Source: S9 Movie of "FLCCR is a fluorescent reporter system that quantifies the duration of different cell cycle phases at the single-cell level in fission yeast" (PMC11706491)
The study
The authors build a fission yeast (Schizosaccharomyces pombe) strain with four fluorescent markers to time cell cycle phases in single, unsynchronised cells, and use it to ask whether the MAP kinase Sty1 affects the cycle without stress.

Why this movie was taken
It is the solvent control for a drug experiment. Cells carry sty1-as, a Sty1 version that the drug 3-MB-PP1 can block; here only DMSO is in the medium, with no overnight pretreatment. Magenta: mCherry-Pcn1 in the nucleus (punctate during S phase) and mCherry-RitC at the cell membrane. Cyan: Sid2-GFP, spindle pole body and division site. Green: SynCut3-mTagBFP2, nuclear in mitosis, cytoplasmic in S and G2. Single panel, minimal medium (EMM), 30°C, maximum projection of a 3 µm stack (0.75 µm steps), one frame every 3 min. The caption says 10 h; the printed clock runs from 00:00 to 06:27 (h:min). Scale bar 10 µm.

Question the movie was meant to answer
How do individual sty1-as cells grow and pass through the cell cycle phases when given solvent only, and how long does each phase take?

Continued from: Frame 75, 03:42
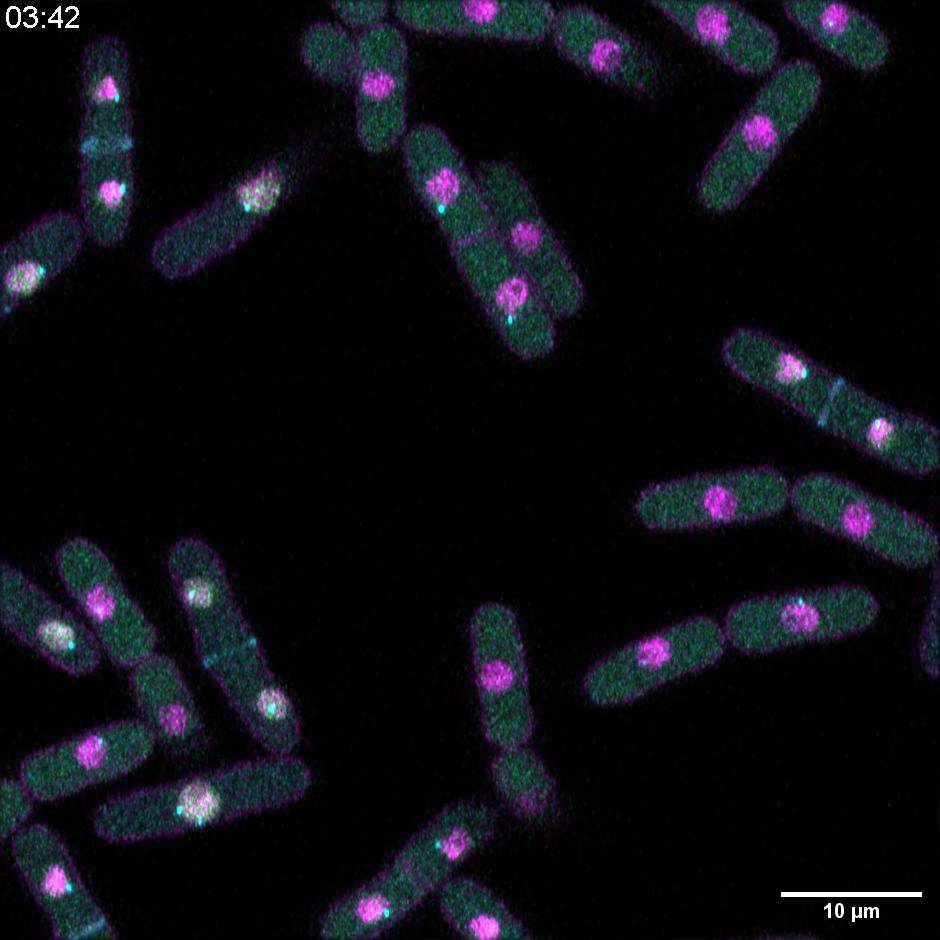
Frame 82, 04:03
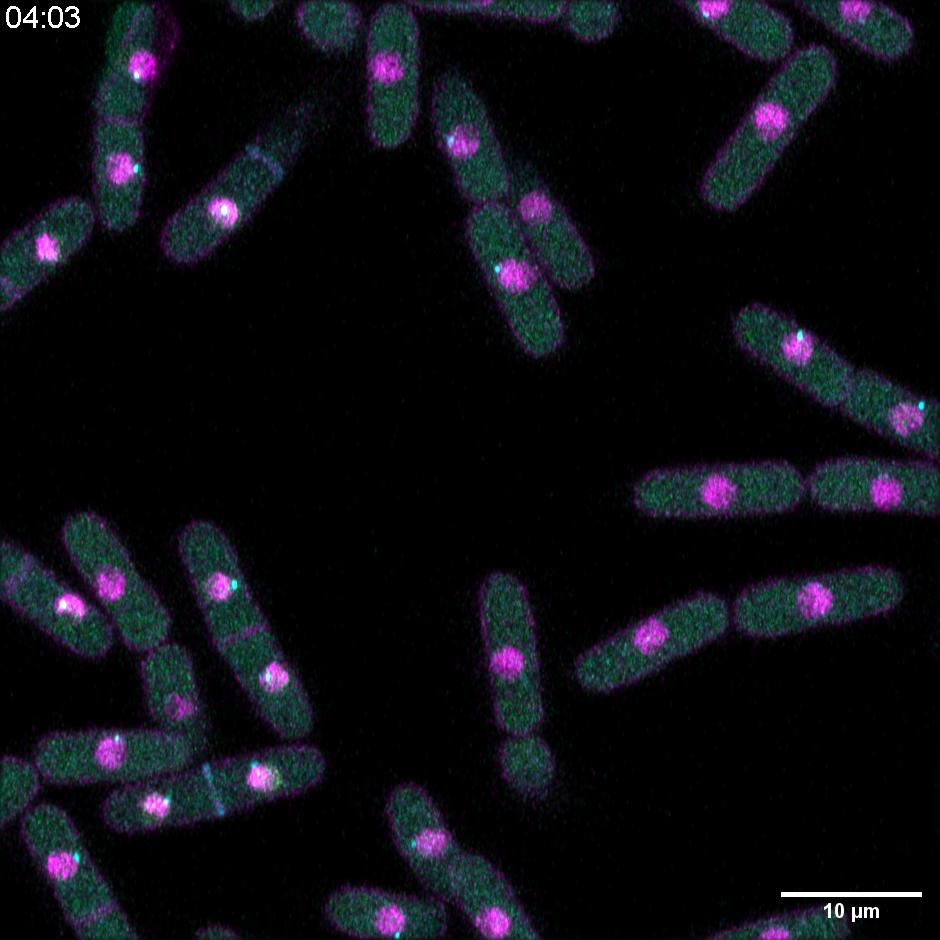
The mitotic cluster moves into cytokinesis and S phase, and no new clear SynCut3 entry follows, so most cells are back in low-Cdk1 states. The roughly 16 µm entrant repeats the slow-then-fast spindle pattern: its nucleus is round at 03:45, its Sid2-marked poles are under 4 µm apart at 03:48 and nearly 10 µm by 03:54. Sid2 reaches its middle as two cortical spots at 03:57 and a bar by 04:00, while the nuclei recoil from about 9 to 7.5 µm apart, supporting spindle disassembly near the onset of septation.

The cell that trailed its two contemporaries into mitosis by 6 min loses septal Sid2 by 04:00, and Pcn1 forms crescents beside remaining nuclear SynCut3. Pcn1 probably lies on replicating chromatin, leaving out the nucleolus.

The central pair hinges apart by 03:45. The 15 and 18 µm entrants of 03:12–03:18 lose septal Sid2 by 03:54; the longer has hinged by 04:03, while the shorter's upper daughter swings aside, probably during separation. Division timing therefore varies little with entry size.

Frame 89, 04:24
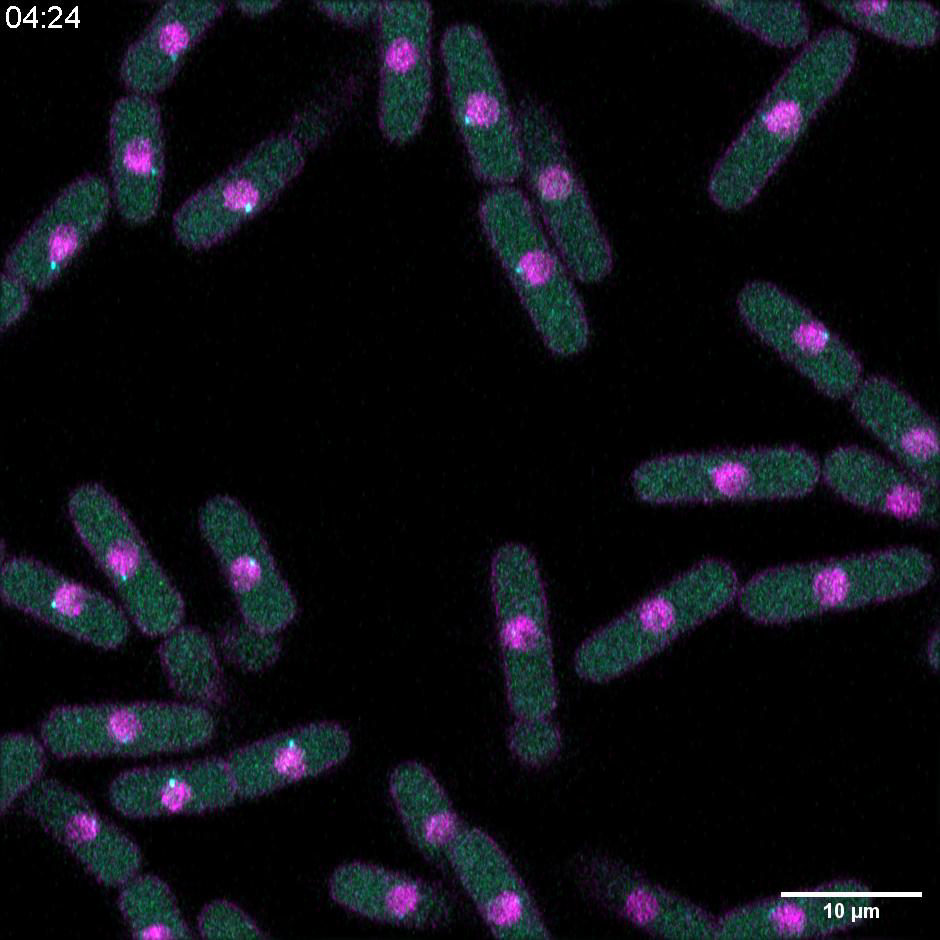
The population is now spending almost all its activity on finishing division and growing in G2, with low Cdk1 nearly everywhere: SynCut3 is cytoplasmic in every clearly visible cell. One tilted cell's nucleus looks slightly richer in SynCut3, but it is too early to call an entry.

The 16–17 µm cell that entered around 03:21 hinges apart at 04:06–04:12, about 45–51 min after entry, the usual lag. One daughter then swings out of the focal range, probably pushed by turgor as the septum splits. The roughly 16 µm entrant loses septal Sid2 between 04:12 and 04:18, leaving RitC-marked membrane, and by 04:24 its middle is notched and the daughters begin to hinge, 45–48 min after entry. Its Pcn1 is uneven as SynCut3 leaves, again compatible with S phase in septated cells. Pairs near the upper and lower left also separate.

Sid2 dims at the poles of an earlier separated pair, compatible with the septation pathway shutting down. Several flat interphase cells lengthen by about 1–1.5 µm, bringing the longest to about 15 µm, near the size at which earlier cells entered mitosis.

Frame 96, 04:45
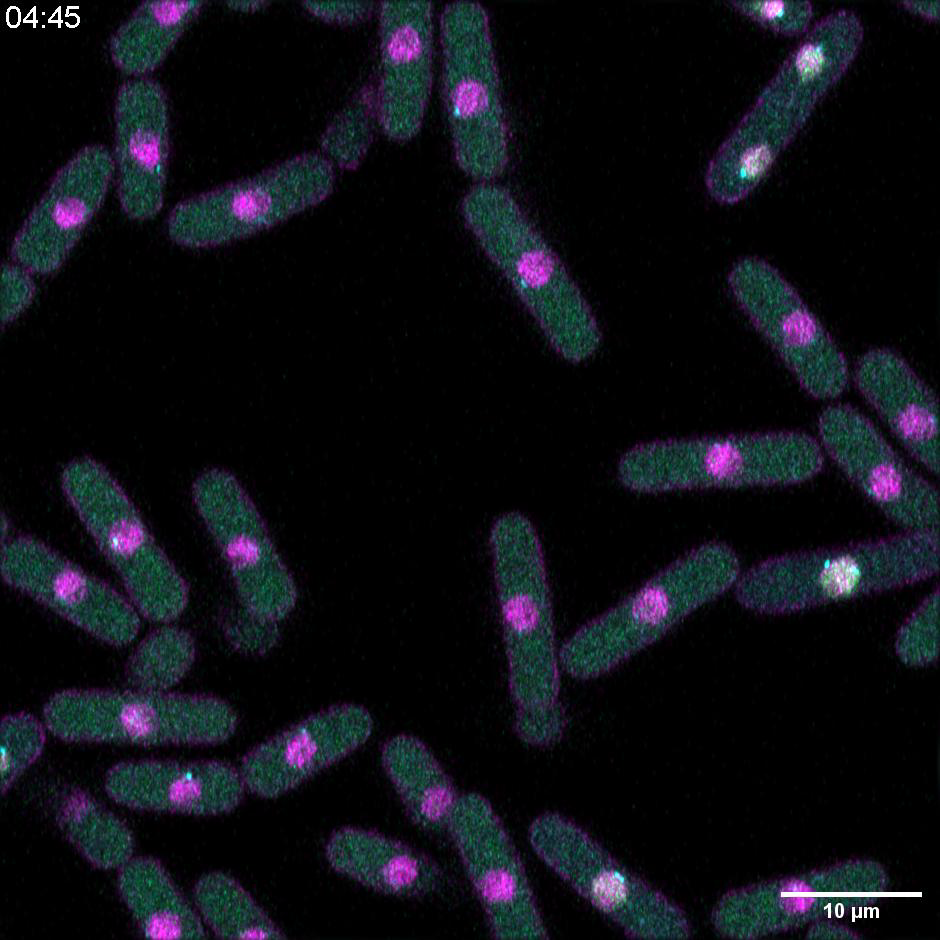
A new wave of Cdk1 activation is ending the lull, as G2 cells that had grown to roughly 14–16 µm switch into mitosis one after another. The upper-right cell, about 15.5 µm long, starts to import SynCut3 at 04:27–04:30. Its nucleus fills by 04:36, begins to lengthen at 04:39, is drawn into a thin streak at 04:42 and is two nuclei by 04:45, with Sid2-marked poles about 10 µm apart. Anaphase B therefore takes only about 6 min after a longer round-nucleus stage, as before.

The tilted cell whose nucleus was slightly SynCut3-rich was indeed entering: its nucleus is stretched at 04:42, before it leaves the focal range. Two more cells enter at about 04:39–04:42 and 04:42–04:45. The first still has a round nucleus, and its opposed Sid2 spots suggest a short bipolar spindle.

The lower-left septated pair, the earlier 16 µm entrant, is fully hinged by 04:27–04:30, about 48–54 min after entry, close to the other pairs. Both daughters keep a polar Sid2 spot through 04:39.

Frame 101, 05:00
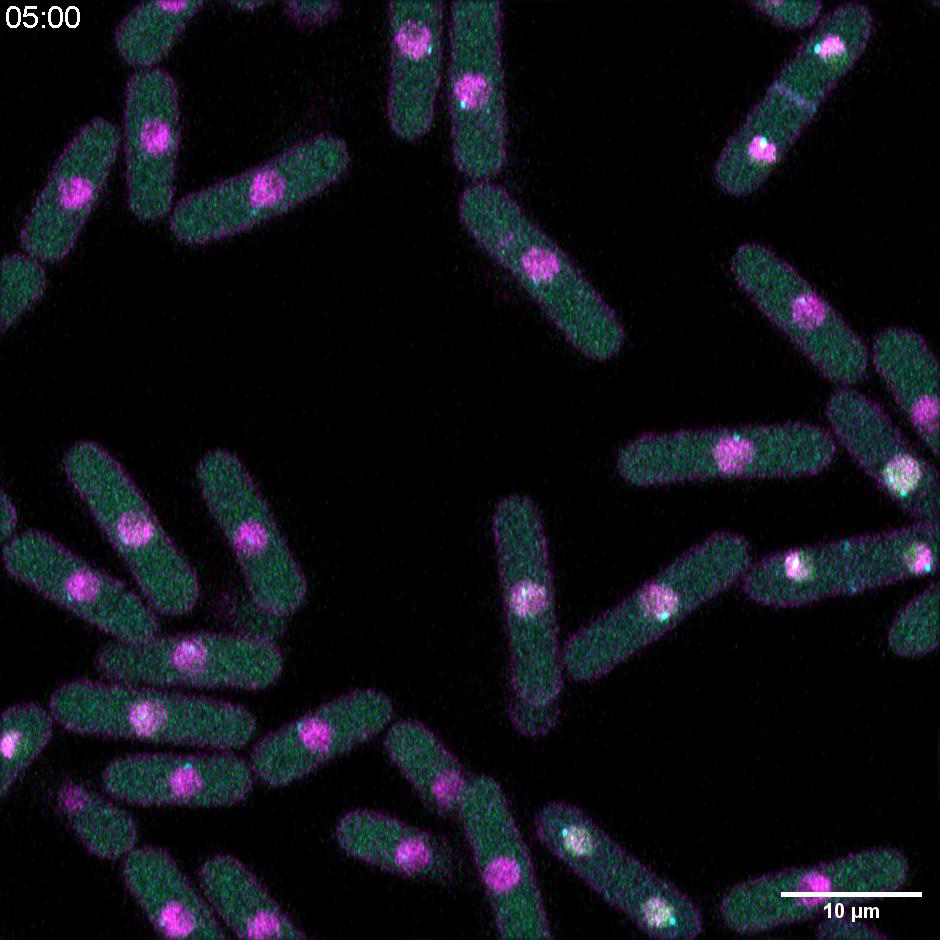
Anaphase is sweeping through the new mitotic group while the first entrant begins septation. The upper-right cell recruits Sid2 to its middle at 04:48, 18–21 min after SynCut3 entry, and now carries a bar across it. SynCut3 has returned largely to the cytoplasm, and Pcn1 is compact and uneven, compatible with S phase starting before separation.

The 04:39–04:42 entrant goes from round nucleus at 04:45 to two by 04:54, with two cortical Sid2 spots now at its middle, probably the contractile ring seen edge-on. The 04:42–04:45 entrant keeps a compact nucleus until about 04:51, then drives its poles about 10 µm apart by 05:00, repeating the wait and fast anaphase B.

The tilted entrant has probably divided too: at 04:54 a small, SynCut3-tinged nucleus shows within each of two flat cells, about 8 µm apart with a trace of Sid2 between them, as expected of its two daughters lying beneath.

Cdk1 probably switches on in another right-hand cell, which imports SynCut3 at 04:54–04:57 and depletes its cytoplasm by 05:00. The two central cells show slightly richer nuclei, too early to call. A flat interphase cell above them reaches over 16 µm without entering, reinforcing the spread in entry size.

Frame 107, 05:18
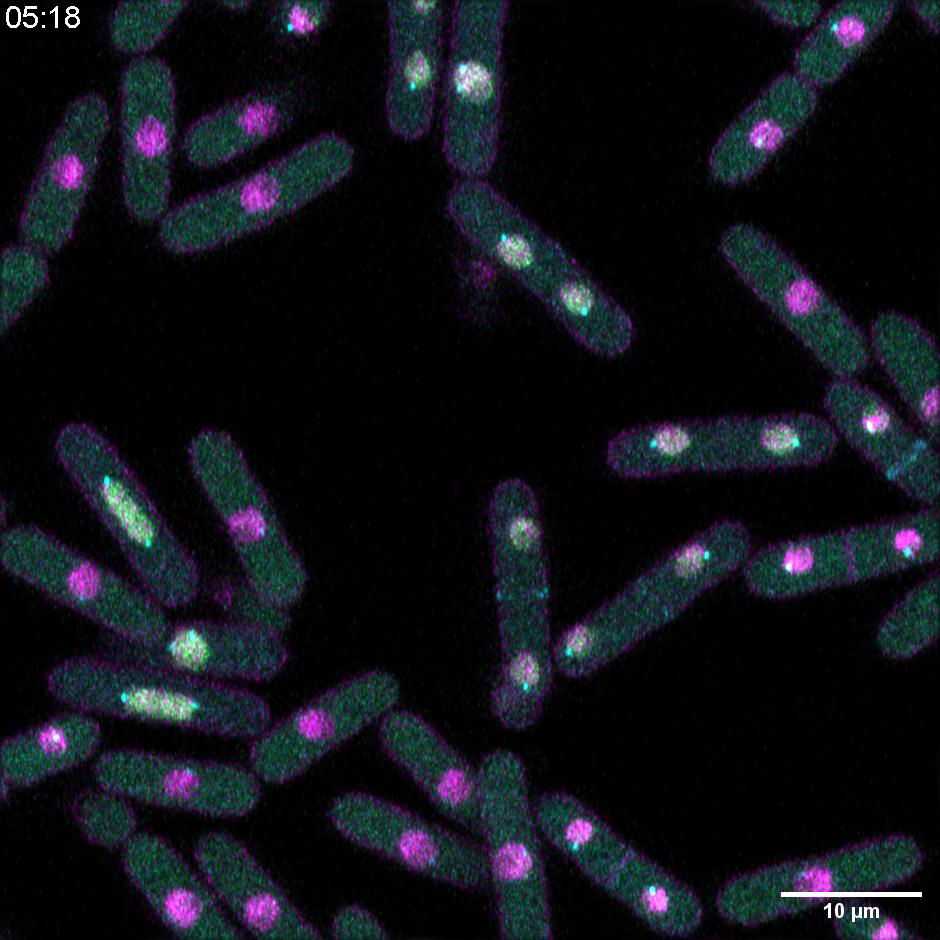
Cdk1 has probably switched on in the largest burst yet, as a cohort that grew together through the lull reaches mitosis. The two central cells were indeed entering: SynCut3 fills their nuclei by 05:03, the nuclei are drawn out at 05:12 and divided by 05:15, and the upright cell has cortical Sid2 spots at its middle by 05:18. The long flat cells above them follow, filling by 05:06 and dividing by 05:18. In the horizontal one, the Sid2-marked poles move from about 3 to 10 µm apart in 6 min, again fitting rapid anaphase B. Two lower-left cells, clearly nuclear by 05:09, are now mid-anaphase; a neighbour and a cell at the top are still round.

Earlier entrants complete septation on schedule. The 04:54–04:57 entrant carries a Sid2 bar by 05:18, and the 04:39–04:42 cell has lost septal Sid2 by 05:15, about 33–36 min after entry, leaving RitC-marked membrane beside compact Pcn1. The upper-right daughters hinge apart 48–51 min after entry. Entry timing is thus staggered while mitotic timing stays uniform.

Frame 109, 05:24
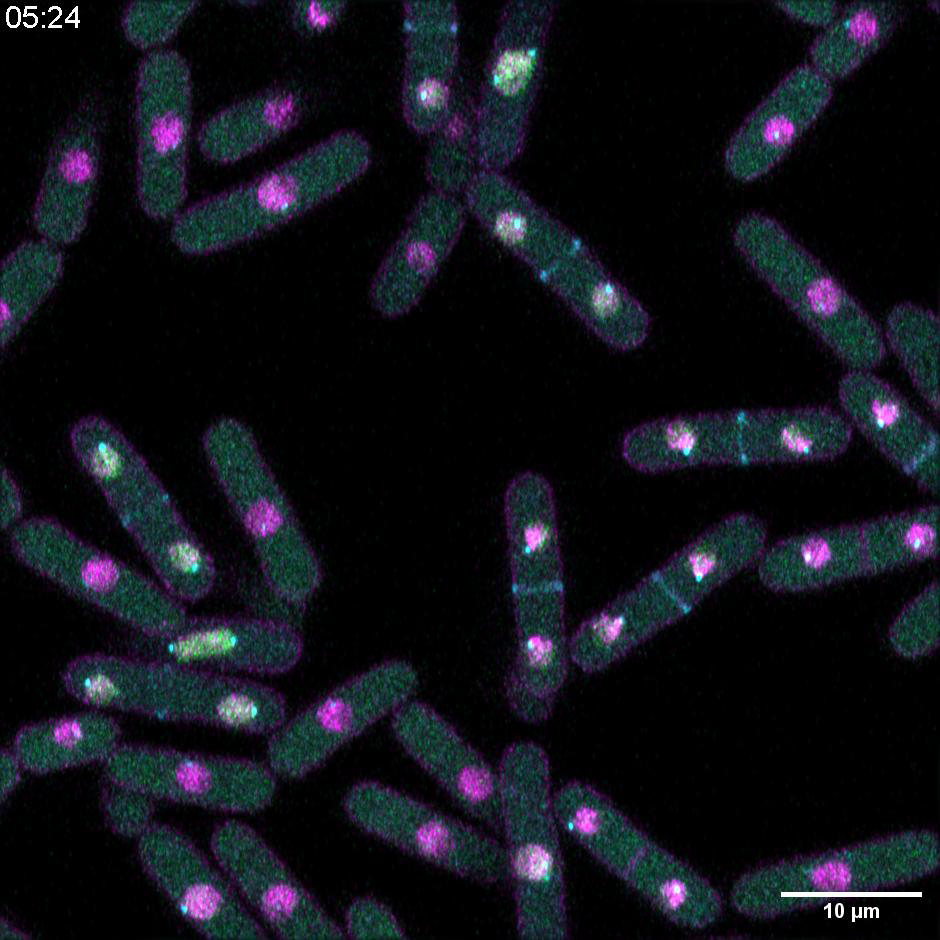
The big mitotic cohort is moving from anaphase into septation, and its laggards show the same wait followed by rapid spindle elongation. In the two lower-left cells caught mid-anaphase, the Sid2-marked poles move from about 5 to 11–12 µm apart in 6 min, and faint cortical Sid2 spots now appear at their middles. Their neighbour held a round nucleus until 05:21, then stretched it to about 4.5 µm between poles. The top cell's nucleus is only turning oval, with opposed Sid2 spots.

The two central cells are probably past mitotic exit: Sid2 forms a bar across each, SynCut3 is leaving, and the nuclei recoil from about 10 to 8 µm apart, supporting spindle disassembly as septation starts. Pcn1 becomes compact and uneven in both, compatible with early S phase. The long flat cells above them trail slightly, with Sid2 now at their division sites. A short, single-nucleus cell swings out from beneath one of them at 05:21, probably a released daughter of the tilted cell that was in anaphase at 04:42.

The upright cell at the bottom is probably entering mitosis, as SynCut3 brightens in its nucleus over 05:21–05:24, though its cytoplasm is not yet clearly depleted.

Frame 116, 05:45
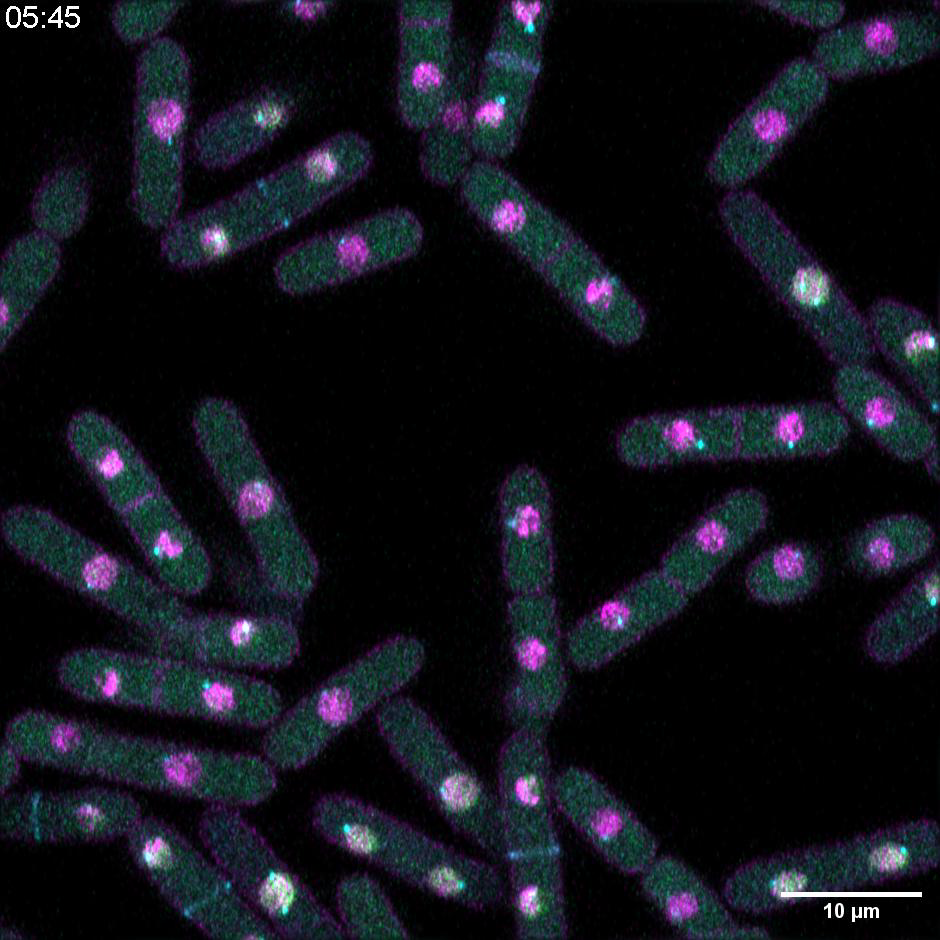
Cdk1 activation keeps spreading as the first members of the cohort finish dividing. The upright bottom cell was indeed entering mitosis: its nucleus divides by 05:36 and Sid2 spans its middle by 05:42, about 18–21 min after entry. The flat upper-left cell imports SynCut3 at 05:27–05:30, stretches its nucleus at 05:36, divides it by 05:39 and has cortical Sid2 spots by 05:45, the same lag. Two later entrants near the bottom hold compact nuclei at 05:36 and separate them by 05:45. SynCut3 is now filling further nuclei, including that of the long upper-right cell, about 15–16 µm long.

The two central cells lose septal Sid2 by 05:36, leaving RitC-marked membrane. The oblique one is hinging apart by 05:45, roughly 45 min after entry, and its Pcn1 is rounder and more even, compatible with S phase ending. Pcn1 remains crescent-shaped or lobed in several daughters that septated later, so replication is probably still under way there. Staggered entry still feeds a nearly fixed division program.

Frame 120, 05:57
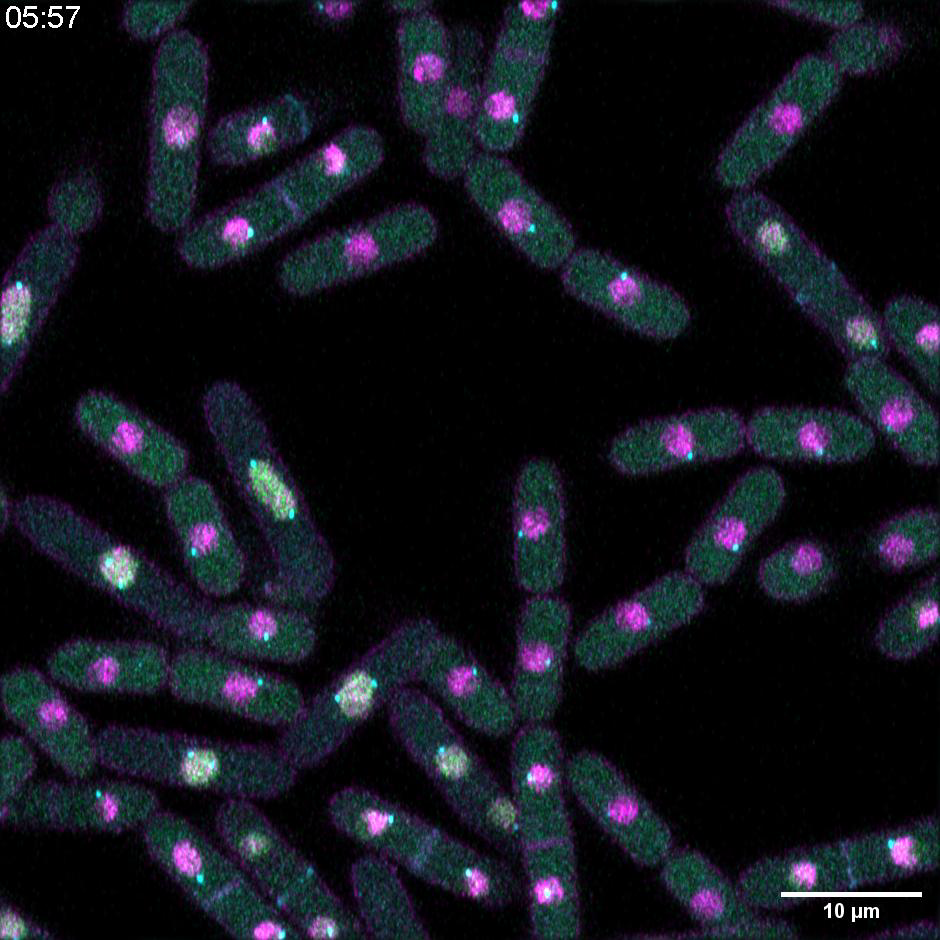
Cdk1 has probably switched on in a lower-left cluster of G2 cells, about 14–16 µm long, while the cohort ahead of them separates. SynCut3 enters four nuclei between 05:48 and 05:54. In the horizontal cell, two close Sid2 spots appear as import begins, probably duplicated spindle poles moving apart. The diagonal cell's poles now oppose across a round nucleus, and the uppermost, round at 05:54, has an oval nucleus with poles about 4.4 µm apart, so anaphase is probably starting.

The long upper-right cell goes from round nucleus at 05:48 to two by 05:54, with cortical Sid2 spots by 05:57. The upright bottom cell loses septal Sid2 by 05:54, leaving RitC-marked membrane about 30–33 min after entry.

Several septated pairs, including the long flat cells that entered by 05:06, hinge apart at roughly 45–54 min. Their lobed Pcn1 becomes rounder and more even around separation, again compatible with S phase ending.

